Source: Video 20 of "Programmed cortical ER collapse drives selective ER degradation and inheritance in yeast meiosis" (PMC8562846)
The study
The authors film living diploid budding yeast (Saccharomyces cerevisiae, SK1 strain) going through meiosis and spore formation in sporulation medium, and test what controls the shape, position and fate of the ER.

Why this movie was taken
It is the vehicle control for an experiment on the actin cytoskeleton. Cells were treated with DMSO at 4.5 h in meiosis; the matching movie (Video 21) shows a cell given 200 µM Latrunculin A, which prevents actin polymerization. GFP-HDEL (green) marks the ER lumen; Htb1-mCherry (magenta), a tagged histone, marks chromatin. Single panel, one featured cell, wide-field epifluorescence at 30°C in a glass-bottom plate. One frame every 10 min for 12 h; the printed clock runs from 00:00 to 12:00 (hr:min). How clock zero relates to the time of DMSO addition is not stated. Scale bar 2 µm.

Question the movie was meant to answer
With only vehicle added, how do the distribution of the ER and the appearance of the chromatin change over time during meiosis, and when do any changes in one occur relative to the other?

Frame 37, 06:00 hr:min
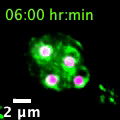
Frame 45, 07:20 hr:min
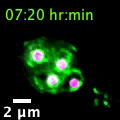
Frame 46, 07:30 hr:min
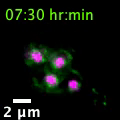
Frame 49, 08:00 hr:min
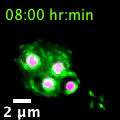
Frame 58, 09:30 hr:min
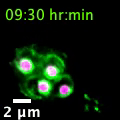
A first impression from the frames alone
Spore nuclei make abrupt, reversible, unsynchronized moves long after meiosis, with the dark space changing sides. Seen: one nucleus moves outward about 1 µm between 05:40 and 06:50 and is back within about 10 min by 07:00. A dark space lies on its inner side around 06:30 and on its outer side from 07:00. The same spore's dark space had already appeared, faded and reappeared between 04:40 and 06:00. A second spore's nucleus moves outward about 0.8 µm around 09:40-10:00, jitters, and returns by 12:00. Its outer ER crescent weakens and then re-forms. Siblings barely move, so whole-ascus rotation and stage drift are poor explanations. Established knowledge: spores form new vacuoles and are often treated as quiet once enclosed. Inference: the nucleus and a vacuole may exchange places, cytoskeletal force may move the nucleus, or the whole spore may turn inside the mother cell. As this is the actin control, it matters whether these moves need actin.

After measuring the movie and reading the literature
Spore nuclei shift position hours after meiosis
In one yeast ascus filmed for 12 hours, two of the four spore nuclei moved up to about 0.9 µm relative to their siblings four to ten hours after meiosis II, one of them in a single 10-minute step with a dark space changing sides, but the film cannot say whether the nucleus moved inside the spore or the whole spore turned.

What could not be tested comes first: nothing here marks the vacuole or the spore surface, and the movie is a three-slice maximum projection every 10 min. Whether a nucleus moved inside a spore, or the spore turned, is therefore open, and so is the force.

What is seen concerns 2 of 4 nuclei in 1 ascus. Nuclei A and D, at opposite ends, keep a 5.0 µm spacing (SD 0.09 µm). Against that axis the lower-left nucleus C creeps outward from 05:50 to 06:50, then steps 0.96 µm in one interval, about eleven times its usual step, at every threshold tried. The ascus outline holds still: area 31.4 to 32.0 µm², centroid shift 0.04 µm. The dark space beside C is on one flank to frame 35, faint in 36-37, on the other flank in 38-42 and back on the first from 43. The first reader's event is real, but 'reversible' is too strong: C settles about 0.67 µm from where it began and stays. Nucleus B makes a slower, noisier excursion from 09:40, up to 0.94 µm, with a partial return; its largest step is only three times its median, and the outline is less steady then.

A spore is nearly round, with its nucleus off-centre next to what is probably a vacuole; Vph1 marks such vacuoles in other cells of the study. Passive rolling or rearrangement explains most of this, though in-plane rolling alone does not explain the fading dark space.

Across 4 other movies tracked, none gives a clean repeat. V4's 0.71 µm pair step falls where green rises from 78 to 106 and the bright area falls, as expected of vacuole rupture and ascus compaction, a known process. V7's 0.8-0.9 µm steps fall as spores pack together by eye, without a brightness jump. Smaller later steps in V4 and V7 (0.47-0.49 µm) are unexplained and could favour a repeat. V1 has no step above 0.45 µm. The LatA cell is the quietest (99th percentile 20-min change 0.20 against 0.77 µm), but it is one saturated, abnormally packed cell, so nothing firm follows about actin.

The paper passages read do not mention these moves, and Fig. 4F stops at 170 min after anaphase II. My searches found no report, a limited sample. What remains new is a description in one ascus.

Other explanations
1. Whole-ascus rotation, drift or tracking error: rejected for C (A-D SD 0.09 µm, silhouette unchanged, three thresholds); less firmly for B, whose silhouette overlap dips to 0.905. Under 5%.
2. Mother-vacuole lysis and ascus compaction moving the spores: fits V4 frames 73-74 (green mean 78 to 106, bright area 2747 to 2506 px, 0.71 µm pair step). For V7 the packing is by eye and the green mean does not jump (105 to 106, frames 59-60), so lysis there is not shown. V20 shows no shrinkage or brightness change at C's step. About 10% for local contact.
3. Motion in depth or slice selection: integrated magenta is flat but clipped, so not excluded. About 15%; it would still be a real change of orientation.
4. Actin or microtubule transport: not tested. V21 (LatA) is the quietest (99th percentile 20-min pair change 0.20 µm against 0.77), which is in favour, but it is 1 cell, saturated, with nuclei around one large dark space, and V1 without drug also lacks steps over 0.45 µm. About 10%.

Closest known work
Nearest opened: PMC8562846 (source, passages): same cells and stage; spore vacuoles persist when the mother vacuole lyses; no nuclear motion reported in the passages read.
PMC10890087 (opened, passages): vacuole rupture compacts the ascus; actin is dispensable for prospore membrane growth and closure but needed for later spore wall deposition. It offers an explanation for the V4 step; the passages read do not mention nuclei moving in closed spores.
PMC6711709 (opened, but my search words returned no passage; abstract only): nuclear remodeling in meiosis II, an earlier stage.
PMC8015250 (not opened, abstract): microtubule-independent nuclear movement in fission yeast, needing actin cables; different organism and state.
PMC4359684 (not opened, abstract): nuclear oscillation before meiotic divisions in fission yeast; different stage.
Left as new: only a description, in one ascus, of a late nuclear step with the dark space changing sides.

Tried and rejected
Fitting each nucleus to the other three: C's step contaminates the fits for A and D, so the A-D axis was used. Dark-space tracking by minimum grey is valid to about frame 52 only. Ascus edge positions after about frame 50 are not used, because the burned-in scale bar meets the outline. V4 and V7 steps were not counted as repeats: the largest coincide with compaction or packing and the later ones were not checked further. LatA against DMSO as an actin test was rejected: one cell each and V1 also has no big step.

